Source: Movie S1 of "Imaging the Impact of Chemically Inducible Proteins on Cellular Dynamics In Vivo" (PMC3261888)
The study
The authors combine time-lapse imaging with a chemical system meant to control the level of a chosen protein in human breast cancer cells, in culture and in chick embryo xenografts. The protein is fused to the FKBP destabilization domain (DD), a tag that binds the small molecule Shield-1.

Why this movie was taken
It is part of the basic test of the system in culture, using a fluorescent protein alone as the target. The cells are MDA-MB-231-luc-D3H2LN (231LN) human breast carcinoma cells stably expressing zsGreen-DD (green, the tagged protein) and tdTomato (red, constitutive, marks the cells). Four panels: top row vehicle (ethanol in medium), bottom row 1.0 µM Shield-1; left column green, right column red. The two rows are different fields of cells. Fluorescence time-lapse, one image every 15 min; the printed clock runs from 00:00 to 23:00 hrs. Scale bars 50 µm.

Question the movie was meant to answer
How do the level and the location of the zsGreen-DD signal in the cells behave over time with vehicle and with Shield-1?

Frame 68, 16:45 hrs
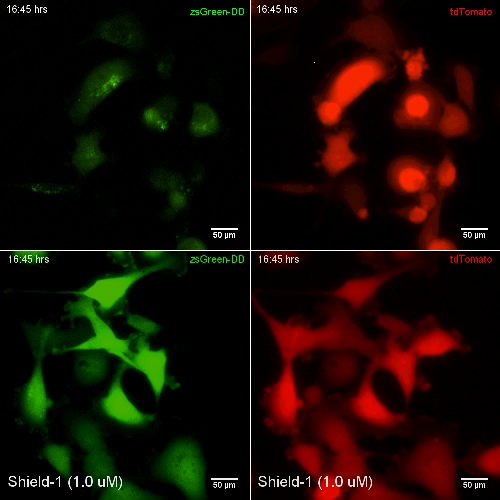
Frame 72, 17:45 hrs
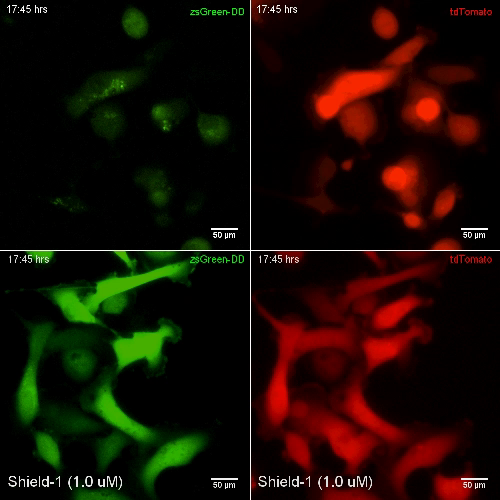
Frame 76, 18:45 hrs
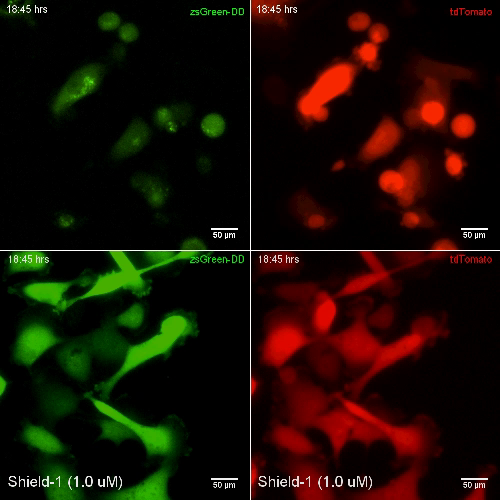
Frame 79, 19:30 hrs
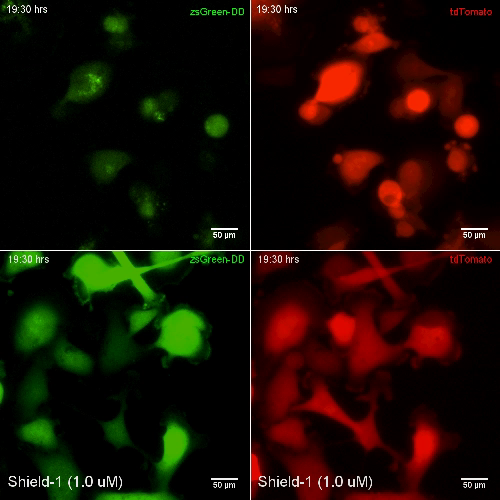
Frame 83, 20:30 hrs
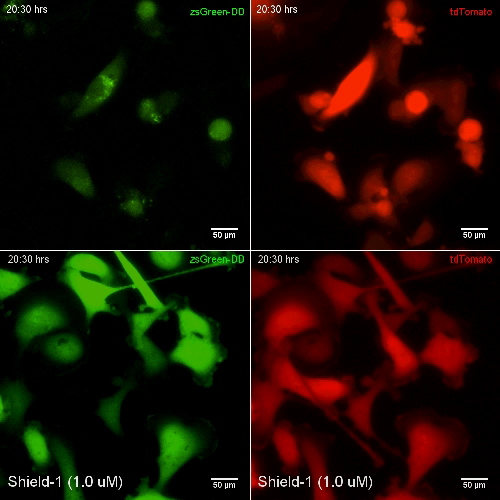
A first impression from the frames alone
Possible cell-in-cell event: an inner sphere appears to become compartmented and then break up inside a spread, vacuolated cell. Seen: a bright tdTomato sphere sits over a broad, dim cell at 16:45-17:30. From 18:15 to 19:30 it contains a round, dimmer compartment that leaves a crescent or ring. By 20:15 it is gone, and a spread cell in its place holds small bright tdTomato bodies next to dark round holes, which remain to 23:00. zsGreen-DD puncta are conspicuous there from about 20:15 to 22:30. Established: carcinoma cells can internalize living neighbours (entosis), leaving crescent-shaped outer cells, large vacuoles and digested inner cells. Inference: this order resembles internalization followed by digestion, and the puncta may mark lysosomal handling of zsGreen-DD. The notes raise a vacuole or engulfed cell at 19:30 but do not follow its later break-up.

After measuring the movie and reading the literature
Round cell flattens beside a speckled neighbour
In one event, what looked like a cancer cell being swallowed and digested by another is better read as a round, hollow-looking cell that separates from the cell beneath it and flattens within one 15-minute frame, while an older green-speckled body stays next to it.

Whether one cell was inside another cannot be decided here: the time-lapse is not optically sectioned and nothing marks membranes, lysosomes or death. What can be checked is whether the sequence, a single event, looks like digestion. It mostly does not.

In the untreated field a bright round cell sits over a wide, faint one from about 16:15 and looks hollow around 18:00-19:30. The first reader saw it break up inside a vacuolated host. Frame by frame there is no gradual break-up. The cell is round at 19:30 and a spread cell is there at 19:45, with no focus or brightness jump. Summed red within the outlined cell falls 10% at that step. A neighbouring round cell that simply flattens in the same field falls 8%. The step therefore looks like flattening.

The faint cell is not the one that ends up with holes. It moves away as a smooth oval with nothing bright inside. The spread, vacuolated cell is most simply the sphere re-attached, though that identity is inferred across one 15-minute gap. The larger 'fragment' is a green-rich round body that already lay beside the sphere from about 14:45 and does not dim in green by 23:00. Its puncta are also older than the event.

Some measurements go against this reading. After the step the outlined red continues to fall, to 38% below its starting value by 22:00, while the control cell does not. Neighbouring light inside the early outline may explain this, but slow loss is not excluded. My hole test fails in the three frames around the change. The red rim beside the sphere comes and goes before vanishing at 18:30. Local puncta do increase. The small upper red body has no traced origin.

The puncta need no digestion story: the paper shows that without Shield-1 the tagged protein co-localizes with the 20S proteasome (R = 0.73, Fig 2D). These particular puncta were not tested.

The paper shows this group at 18 h in Fig 2A without comment. The nearest work I opened, PMC7822940, follows true inner-cell death in MDA-MB-231 cells made to express E-cadherin, which the source cells nearly lack. I put digestion at 5%, and live escape or later uptake of the green body at 12% together; escape is a known fate of inner cells (PMC7563411). Re-spreading of a rounded cell is ordinary behaviour. Nothing new is established, and interest is low.

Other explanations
Exclusive with the best explanation; total 100%.
(a) Sphere engulfed by the dim cell and digested (first reader): 5%. For: halo all round at 66-69; late fall in summed red. Against: dim cell leaves without inclusions; the change takes 15 min; only a 10% step, as in the control.
(b) Sphere was inside the dim cell and escaped alive: 5%. For: surround becomes one-sided by frame 75. Lacking: any section, or a vacuole around the sphere.
(c) The sphere re-spreads and also takes up the green body: 7%. For: they travel together at 80-93, beside a hole. Against: the body does not dim and lies at the cell margin at 86-89.
(d) The sphere dies or leaks: 5%. For: late fall in summed red. Against: a spread, shape-changing cell persists to 93.
(e) Focus, splice or display artefact: 1%. Against: no global step.
Puncta (separate question): proteasome-associated zsGreen-DD is shown for the line in the paper; for these particular puncta neither proteasome nor lysosome was tested.

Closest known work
Nearest opened: PMC7822940 (passages), time-lapse of inner-cell acidification, death and degradation in cell-in-cell structures, including MDA-MB-231 made to express E-cadherin. Same: parental line and the kind of event claimed. Differs: the source cells have negligible E-cadherin, and neither enclosure nor death is shown here. PMC7563411 (passages), entosis review: inner cells may die, divide or escape, so rivals (a) and (b) are known kinds. PMC3261888 (passages and figures): same movie, proteasome-associated puncta. Seen in search only, not opened: PMC10907354, PMC10418304, PMC6002405. Left as new: nothing established; only an uncommented single re-spreading event.

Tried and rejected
Splice, focus or brightness step at 79-80: none. Clipping of the sphere at frame 77: none. Nested fixed circles first suggested full conservation; the outlined sum added for this report shows minus 10% at the step and a later decline, so I dropped 'conserved within a few per cent'. Control flattening added: two bodies appear at 85-87 and rejoin in one flat outline by 89, so I also dropped my earlier 'daughter flattened'. Persistent bright sphere in the same field keeps its size, 378-454 px at 68-92, and its 13-px sum falls only from 111,631 to 103,627 at 76-86. A scale-bar script crashed and was redone. Searches for entosis in this line found little.

